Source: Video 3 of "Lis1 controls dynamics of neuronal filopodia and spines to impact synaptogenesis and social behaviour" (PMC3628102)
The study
The authors compare neurons from normal mice and mice lacking one copy of Lis1, filming the thin protrusions on dendrites (filopodia and spines) in culture and in the living brain, and also test synapses and social behaviour.

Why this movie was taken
It belongs to a FRAP test of actin. Dissociated hippocampal neurons from newborn mice, 12-14 days in culture, carry GFP-actin from an AAV2 virus; brightness reports GFP-actin. A 488 nm laser bleaches a protrusion. Three images precede bleaching, then one every 0.5 s for 180 s (100X objective, 37°C). Conditions are Lis1+/+, Lis1+/-, and Lis1+/- after 1 h in ROCK inhibitors (10 µM each); which is shown here is not known. Single greyscale view; no scale bar or clock seen in the frames supplied.

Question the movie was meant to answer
How does GFP-actin fluorescence in a dendritic protrusion behave over time after bleaching?

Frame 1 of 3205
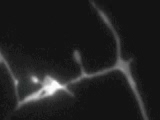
The neuron's thin processes are held up by an actin cytoskeleton in constant turnover. GFP-actin here reports free monomers and filaments together, so brightness also rises with local thickness. In spines and filopodia generally, monomers join filaments mostly at barbed ends near the membrane, while cofilin helps older filaments come apart. Rho-ROCK signalling restrains cofilin through LIM kinase and drives myosin II contraction; other work links reduced Lis1 to altered Rho-family signalling, hence the inhibitors.

Bleaching destroys GFP fluorescence but should leave the actin in place. Free monomer can then refill a protrusion by diffusion within seconds, whereas filament-bound actin recovers only as subunits exchange, typically over tens of seconds in spines; a stable pool stays dark.

Now the neurites form a connected-looking network, with modest GFP-actin along the shafts and at a branch point. One slender branch carries a spine-like protrusion, a swollen head on a narrow neck. Further along, a broad expansion holds far more GFP-actin, probably a dense filament meshwork, perhaps with added thickness. It extends a tapered, filopodium-like process, and a bright bulb beside it seems joined by a faint neck. No protrusion is clearly bleached, consistent with the pre-bleach state, but one frame cannot prove that or identify the target.

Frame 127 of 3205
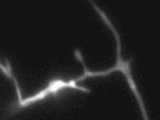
The spine-like protrusion is the FRAP target, and it refills with GFP-actin almost at once. After three pre-bleach images its head darkens abruptly in place, at frames 49-55, losing about 70% of its fluorescence; its neck loses nearly half, while the slender branch and main shaft keep theirs. The next image, by frame 61, restores about 60% of the loss, and by frames 97-113 the head is within about 10% of its starting level.

If images are 0.5 s apart as described, the half-time is below a second. In other neurons, actin monomers cross spine necks that fast, whereas filament exchange took about 10 s for half recovery in one spine analysis [PMC4122166]. The head, no brighter than the main shaft, therefore probably holds mostly diffusible GFP-actin and little stable filament. A longer imaging interval would leave room for filament turnover.

Meanwhile the actin-rich expansion becomes compact. Its bulb-tipped protrusion draws in, the gap in the adjoining shaft closes, and the tapered process lengthens from a GFP-actin knot at its base. Filament assembly and myosin II probably drive this, though folding could contribute. A moving growth cone is another possible identity for the expansion.

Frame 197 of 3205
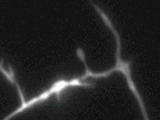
The actin-rich expansion is sending out a new filopodium-like spike from its underside while its body becomes slimmer. The spike appears early, lengthens, then persists, blurring slightly at the end. Parallel filaments growing at barbed ends near the tip probably drive it, with formins or Ena/VASP as likely promoters.

The tapered process first extends slightly, then late in the interval swings toward the slender branch and fades as the GFP-actin knot at its base elongates. This could mean partial retraction with filament disassembly, but tilting out of focus would also dim it.

At the expansion's far end, the sharp bend resolves into a branch point as a continuing neurite becomes distinct. Earlier haze there suggests that the neurite moved into focus rather than grew anew. The branch point shifts slightly toward the expansion while the main shaft stays still, consistent with tension along the neurite.

The bleached spine-like head completes its recovery: relative to the main shaft, its GFP-actin climbs from about 90% to its full pre-bleach level, leaving no clear stable fraction, although a slight change in focus could supply this last step.

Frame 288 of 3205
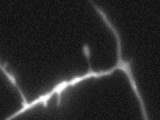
The actin-rich expansion's tapered process closes against the slender branch, so that they read as one continuous strand. They are aligned early in the interval and stay so. This favours swinging over the retraction I suggested earlier, though partial shortening remains possible. Adhesion zippering the two together, or tension straightening them, could do this. The branch then brightens modestly toward the spine base, through overlap, GFP-actin entry or better focus.

The expansion also starts a second protrusion on its underside, nearer the far branch point: a small bump midway, then a short stub. Its first spike blurs, then sharpens and ends longer, so it has probably both grown and moved back into focus. New barbed-end assembly would explain both.

The spine-like protrusion swings more upright as its neck thins, while its refilled head holds its pre-bleach level of GFP-actin, so recovery has reached a plateau. On the far neurite, a side twig folds against its shaft late on.

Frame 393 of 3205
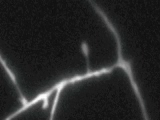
The actin-rich expansion is turning into a slimmer branch point as its first spike becomes a long, bright process leaving the field. The spike first fades to a blur, then appears abruptly at full visible length, already well defined. It probably grew or bent out of focus before settling into the focal plane, so the jump cannot be read as growth speed. The expansion thins and dims at the same step; its actin meshwork may be spreading into the process, though flattening would also reduce brightness.

The second protrusion lengthens more steadily into a blunt stub, better evidence for filament assembly or membrane advance.

GFP-actin also brightens in a beaded line along the slender branch, past the spine base and nearly to the main branch point. The tapered process may be extending along that branch, or actin may be moving within it. The spine-like head persists on its thin neck, with its base shifted slightly toward the expansion. Its signal rises to about 15% above the pre-bleach level relative to the main shaft, which reflects a change in shape, focus or actin content and not further FRAP recovery.

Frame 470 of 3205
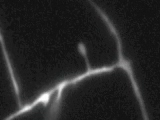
The neurite network holds still for most of this interval, then rearranges quickly near its end. The steeply joining neurite swings more upright and its junction slides outward along the shared process, while the small spur at that junction flattens into it. The slender branch bends slightly and the spine tilts. These near-simultaneous shifts, with the main shaft fixed, suggest a change in tension passed through connected processes, perhaps from myosin II or slipping adhesion.

The second protrusion then draws back into a compact, very bright GFP-actin mass, so its earlier advance was reversible. Contraction may be packing its meshwork; folding would also add thickness. The long process stays defined at its base but spreads into haze further out, indicating that it lifted out of focus rather than bleached or disassembled.

Beading along the slender branch smooths out, consistent with actin redistribution. The spine head keeps the GFP-actin it regained after bleaching, and its neck becomes clearer.

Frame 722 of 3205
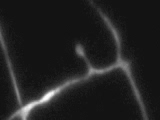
The long process is zippering onto the neighbouring neurite. It swings back into focus and settles against the compact GFP-actin mass, turning two separate bases into one fork. The fork then creeps outward, slides quickly late in the interval, and ends near the steeply joining neurite. In cultured axons, such zippering reflects a balance between adhesion, which favours contact, and tension, which favours a shorter path [PMC5478281]; a similar balance probably acts here. The process's return supports the earlier reading that it had lifted out of focus.

The GFP-actin mass is drawn into a spindle along the shared strand as its underside point disappears. Pulling could stretch its meshwork, while two overlapping processes would add their fluorescence, so brightness here need not mean new filaments.

The spine base is tugged into a small peak, its neck leans, and the branch beside it bows as the kink further along straightens. This suggests that tension redistributes along the branch. The main neurite's arm leading away from the spine briefly bulges with a small actin patch early on, which soon flattens without forming a lasting protrusion. The refilled spine head keeps its signal.

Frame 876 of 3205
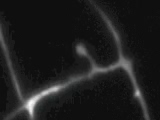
The main neurite is building a local patch of actin beyond its branch point. GFP-actin first gathers there as a faint streak midway through the interval, then sharpens into a fixed spot, and finally bulges from the shaft. In axons of other neurons, transient actin patches serve as precursors of filopodia, though only some patches produce one [PMC8899016], so this may be a nascent protrusion, with Arp2/3-driven branching a likely source. A spike pointing toward the lens could look similar, and no extended spike is visible yet.

The shared strand's actin spindle gradually dims, narrows and lengthens, suggesting that its meshwork is being stretched or redistributed. Late and more quickly, the fork slips back toward the spine. GFP-actin now forms one smooth arc from the strand into the long process, while the neighbouring neurite is dim. This is partial unzippering: tension along this path is probably beating adhesion.

The spine neck curves as its base and the branch point shift slightly away from the fork. Its head, long since refilled after the bleach, keeps its GFP-actin.

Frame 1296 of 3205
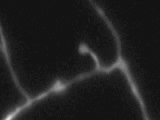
The main neurite's actin patch proves to be a nascent filopodium, confirming the earlier suspicion: it puts out a short bud, then a slender spike with a bright base. The spike soon disappears, leaving GFP-actin as a streak along the shaft that later dims. Barbed-end growth probably built the spike; retraction followed by spreading or disassembly of its actin would explain the loss, though folding onto the shaft is possible.

The long process blurs out of focus, returns as a separate strand, then zippers back onto the neighbouring neurite, so the unzippering was reversible. Meanwhile the bright fork mass shrinks and its GFP-actin divides: a compact swelling forms nearer the spine, while brightness rises further out along the shared strand. Redistribution of the meshwork fits, but local disassembly and new assembly would look similar.

The spine neck bends into a hook, then partly relaxes, as its base moves closer to the branch point. Its refilled head keeps its GFP-actin throughout, so the head holds its regained actin even while its neck is bent.

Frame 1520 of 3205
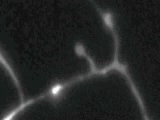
The neurites are concentrating actin into two local swellings. On the shared strand, the swelling nearer the spine rounds up and briefly shows two short points, probably stubby microspikes. It then condenses into an intense, elongated knot. GFP-actin brightens most rapidly midway through the interval, as the strand toward the fork thins and dims. Local filament assembly, drawing in of nearby actin by myosin II, or both would fit; a thicker or better-focused swelling would also look brighter.

The main neurite builds its own swelling, from a streak to a wedge-shaped bulge while the shaft beyond fades. This is a new site: it lies on the opposite arm of the branch point from the earlier filopodium, nearly half the field away, so actin assembly is not confined to one hotspot.

The fork slides outward as its joining neurite bows, stretching the thinning strand. The spine base and branch point shift the same way, and the branch point broadens into an angular junction while the shaft below stays anchored, consistent with a pull along the branch. The spine neck partly straightens and its refilled head keeps its GFP-actin.

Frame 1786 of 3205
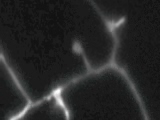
Both actin-rich swellings are now sending out filopodium-like protrusions, so they behave as launch sites. On the shared strand, GFP-actin leaves the compact knot as a broad stub that appears abruptly, then narrows into a tapered process with a wide base and lengthens more slowly. Barbed-end assembly probably drives it, with bundling behind the tip. Haze beneath the knot beforehand suggests the process was partly out of focus, so its sudden arrival overstates growth speed, and some of the knot's intensity may have been overlapping process.

The main neurite's swelling gives cleaner evidence of growth: a corner becomes a bud, then a steadily lengthening spike, while the body slims. With the earlier spike on the other arm, this shows that the main neurite can make filopodia from separate actin patches on both sides of its branch point.

The fork slides toward the knot early as its joining neurite straightens, then slips back slightly, as tension and adhesion rebalance. The main branch point loses its side bulge and smooths. The spine neck straightens; its refilled head keeps its GFP-actin.

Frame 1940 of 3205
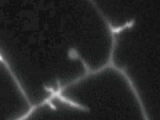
The knot on the shared strand is changing from a compact actin store into a multi-spiked hub. GFP-actin first brightens in a bead just forkward of the knot, and a spike then grows from that bead, again suggesting that a local actin patch precedes a filopodium. On the opposite side, a bud lengthens steadily into a bent spike beside a thinner, fainter one. The knot slims and dims meanwhile, so its meshwork may be supplying or reorganising into these spikes, with Arp2/3 branching as a possible source and barbed-end elongation following.

The tapered process swings toward the slender branch, bringing its tip into view; its earlier length is unknown, so growth cannot be judged. Its own side spur forms, then is lost late, perhaps by retraction or merging.

The main neurite's swelling slims as its spike brightens at the base, blurs, then reappears longer and kinked; refocusing probably exaggerates the final step. The spine head dips toward the branch as its neck bends, without abrupt bleaching and refilling.

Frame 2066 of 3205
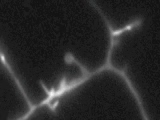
The tapered process from the spiky actin hub is folding onto the slender branch, repeating the alignment seen much earlier. It drifts toward the branch slowly, swings faster midway, then abruptly lies along it, so the branch brightens from the hub almost to the spine base. Overlapping GFP-actin is enough to explain that rise without new filaments. Adhesion probably zippers the pair once they touch; a pivoting base or local contraction could have started the swing.

The hub's other filopodia change independently. The fainter spike near the branch lengthens and thickens, then shortens over a broad base as the process folds; its opposite neighbour straightens into a thin needle. The forkward spike hooks back at its tip, and the hook lengthens, suggesting tip growth after bending.

The main neurite's spike extends gradually, with an actin bead midway and a blurred tip, supporting real growth. The spine neck straightens and its refilled head keeps its GFP-actin.

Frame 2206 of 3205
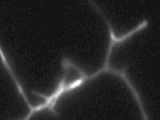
The tapered process lying along the slender branch is concentrating actin near its far end, just short of the spine base. A GFP-actin bead appears there early, then elongates quickly into an intense rod that persists. Because it builds after the fold, simple overlap no longer explains all the brightness. Local assembly or myosin-driven packing is likely, perhaps where adhesion to the branch strengthens, though further stacking or better focus could add to it.

The hub's filopodia bend and adhere. The hooked spike's tip reaches back to the hub, closing a loop whose gap shrinks late, consistent with zippering. The needle pivots abruptly toward the steep neurite and fades, while the spike nearest the spine extends faintly toward its head.

The main neurite's filopodium loses its bead, and its base slides toward the branch point, leaving an actin-rich V. Its sharper tip partly reflects refocusing.

The spine head dims gradually while blurring, favouring defocus over targeted bleaching; no recovery follows.

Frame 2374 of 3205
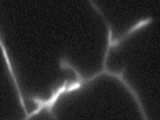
The main neurite's filopodium is pivoting and arching through the focal plane. Its outer half briefly gives way to haze, then the process returns at a lower angle, later swinging up again to end slightly longer. Its shaft near the base stays blurred while the outer half is brighter than before. The displaced return and haze favour movement over bleaching and recovery; the bright outer segment may be actin-enriched, or simply better focused. A pivoting base, perhaps with myosin pulling on its actin, could drive the swing.

The hub's spike nearest the spine reaches the blurred head, then curls back and is lost, leaving a short point by the end. This looks like transient probing, though overlap cannot prove contact. The needle collapses into a broad stub as GFP-actin intensifies in the hub, consistent with retraction, zippering and packing of its actin. Late on, the fork slides outward and its joining neurite steepens, again suggesting shifting tension. The spine head stays dim and blurred while its curved neck becomes clearer; unlike the earlier bleach, which was abrupt and in place, this loss came gradually as the head moved.

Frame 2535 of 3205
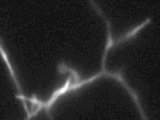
The spiky actin hub is growing again: its broad stub, left when the needle collapsed, extends a filopodium that reaches the steep neurite and then pushes past it. The advance is steady through contact, consistent with barbed-end assembly, and the overshoot shows that the encounter neither stopped the tip nor led to immediate zippering. The filopodium may cross above or below the neurite without adhering. A short side bud rises from it, while strands toward the fork open into small loops.

Along the slender branch, the intense actin rod persists at first, then dims as GFP-actin spreads in a thin line past the spine base toward the main branch point. The folded process is probably elongating along the branch as its packed actin disperses or disassembles. The hub's short point lengthens toward the spine neck and, as the rod fades, becomes the brightest actin beside the spine.

The main neurite's filopodium swings upright, then abruptly back, and its V-shaped base flattens into the shaft. The spine head stays blurred but otherwise little changed.

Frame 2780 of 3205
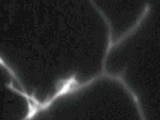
The spine-like protrusion is folding down onto the hub's actin-rich point beside it, and the two merge into one bright mass. This point is a different strand from the earlier rod, which has already spread out along the branch. The spine's head sinks steadily and its neck closes toward the point, whose GFP-actin first compacts, then spreads up along the neck. Contraction, adhesion or simple overlap could explain this; GFP-actin entering the spine is possible but unproven. The line past the spine base dims, so that advance did not persist.

The hub's filopodium lengthens beyond the steep neurite, then swings toward alignment with it and forks at its tip late on, suggesting new local filament growth. Small spikes also rise from the hub, while the fork below fills with GFP-actin as its loops narrow and the neurite tilts, probably as strands zipper and actin packs together.

The main neurite's filopodium swings upright until its tip leaves the field, then returns lower, slightly longer and more evenly dim as its base loses signal. This gradual, widespread dimming points to redistribution or defocus, since total fluorescence in the field shows no steady decline from imaging.

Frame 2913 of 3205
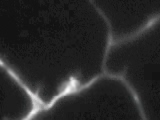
The hub's filopodium is now zippering onto the steep neurite it had crossed, so the encounter that earlier brought no adhesion ends in attachment. Its forked tip first bridges to the neurite and the gap between them narrows. A kinked loop persists for a while, then straightens fairly quickly into one taut strand. Adhesion probably closes the pair and tension removes the slack. The gap at the fork also fills, leaving a triangular web that is less intense than before, as if its packed GFP-actin spreads along the strands; a thin membrane veil could look similar. One small spike persists at the hub.

The merged mass of spine and hub point gradually becomes shorter and rounder, ending with a small knob that may be a new bud or the spine head refocusing. The branch beyond sharpens.

The main neurite's filopodium swings down and lengthens until it leaves the field, with a bright outer segment and blurred base. Tip growth is likely, though unbending or sliding could contribute.

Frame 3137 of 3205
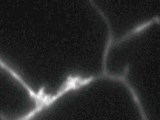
The gap between the hub and the slender branch is closing by actin-rich bridging. The hub's small spike thickens and brightens, while a bud on the facing branch grows into a short spike that arches toward the hub, encloses a small loop, then merges as the gap fills. New filament assembly probably builds this spike, and adhesion then zippers it in. The kink at the branch's base straightens alongside, consistent with tension, and GFP-actin becomes dense where the strands meet, though overlap adds to this.

The merged mass of spine and hub point broadens and becomes angular with short points. Late on, the strand beside it brightens and thickens as its far end draws slightly back from the main branch point, so its actin is probably packing rather than advancing.

The main neurite's filopodium straightens; its tip returns to view and its bright segment shifts toward the base, favouring partial retraction or sliding. A short twig on the main neurite's other arm, just beyond the branch point, becomes longer and clearer, by growth or refocusing.

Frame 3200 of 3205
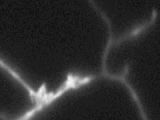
The hub keeps extending its remaining spike, which lengthens and broadens into a GFP-actin-rich wedge by mid-interval and then holds its shape. Branched assembly at the base with barbed-end growth toward the tip would produce this form. The web beside it begins to show a faint cleft, so its strands may be separating slightly.

The merged mass of spine and hub point sharpens into one dominant point facing away from the branch, while the strand beside it ends further from the main branch point, supporting packing or retraction over advance. The point could be a new microspike or part of the old spine.

The main neurite's filopodium stays fairly straight, then bends upward at its tip late on. Its middle segment becomes shorter and more diffuse, so bending and defocus outweigh evidence for disassembly.

The bleached head refilled at the start of the movie but is now lost within the merged mass, so its brightness no longer reports recovery. With its shaft-like GFP-actin content, bending neck and final folding, the 'spine' was perhaps a bulb-tipped filopodium and not a mature actin-rich spine.

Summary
A spine-like protrusion is bleached after three images and refills with GFP-actin almost at once, while the neurites around it remodel vigorously. No clock is visible, so times are frame numbers; each microscope image fills about 15 video frames. From 1 to 470, the head darkens (49) and recovers, and the broad actin expansion slims, sends out spikes and draws one back. From 470 to 1520, the long process zippers onto its neighbour, peels away and rejoins, while one arm of the main neurite makes and loses a filopodium. By 1786, an actin knot on the shared strand and a swelling on the main neurite's other arm carry new spikes. By 2206 one spike has folded along the slender branch, leaving an intense rod that later disperses. From 2374 to 3200, a hub filopodium crosses the steep neurite and later adheres to it, and the spine-like protrusion folds onto another strand of the hub. Barbed-end assembly, Arp2/3 branching and myosin II contraction probably drive these changes, but GFP-actin alone cannot separate them. Defocus and overlapping processes also alter brightness.

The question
GFP-actin in the protrusion recovers rapidly and nearly completely. The head falls to about 27% of its pre-bleach fluorescence at 49, while the main shaft shows no drop. It returns to about 71% in the next image (61), 88% in the one after (79) and over 90% by 97-113, and reaches its pre-bleach level relative to the shaft by about 173-203. The half-time is therefore under one image interval and no clear stable fraction remains. If images are 0.5 s apart, this fits monomer diffusion better than filament exchange, which takes about 10 s for half recovery in one spine study [PMC4122166]. The interval is uncertain, since about 214 images are present and not the 363 described. Later brightness changes come from movement, focus and merging, so they should not be read as recovery. Another FRAP movie of the study shows a far brighter, more actin-rich head that stays mostly dark over a similar number of images, so the fast refilling is not general. Genotype and ROCK effects cannot be inferred from one unlabelled protrusion.

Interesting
1. The main neurite makes filopodia from actin patches at two separate sites, one on each arm of its branch point (876-1296, then 1520-1786). A brief patch near the second site faded at about 590 without a lasting protrusion, so not every patch may succeed. I am confident of the two sites, less so of their cause. Imaging Arp2/3 or PI(3,4,5)P3 with actin, then inhibiting Arp2/3, would test what decides a patch's fate.

2. The main branch point ends displaced toward the actin hub, while the shaft below stays anchored (470, 1786, 2374, 3200). The hub may pull on the neurite and reshape branching. I am confident of the displacement, less so of the pull. Laser-cutting the slender branch should make it recoil; blebbistatin would test myosin II.

3. A filopodium crosses the steep neurite without adhering (2535), then zippers onto it (2913). Adhesion may need alignment, or time to recruit adhesion molecules; alternatively, the two first crossed at different heights. I am fairly sure of the sequence only. Z-stacks with labelled N-cadherin or NCAM, plus blocking antibodies, would separate these.

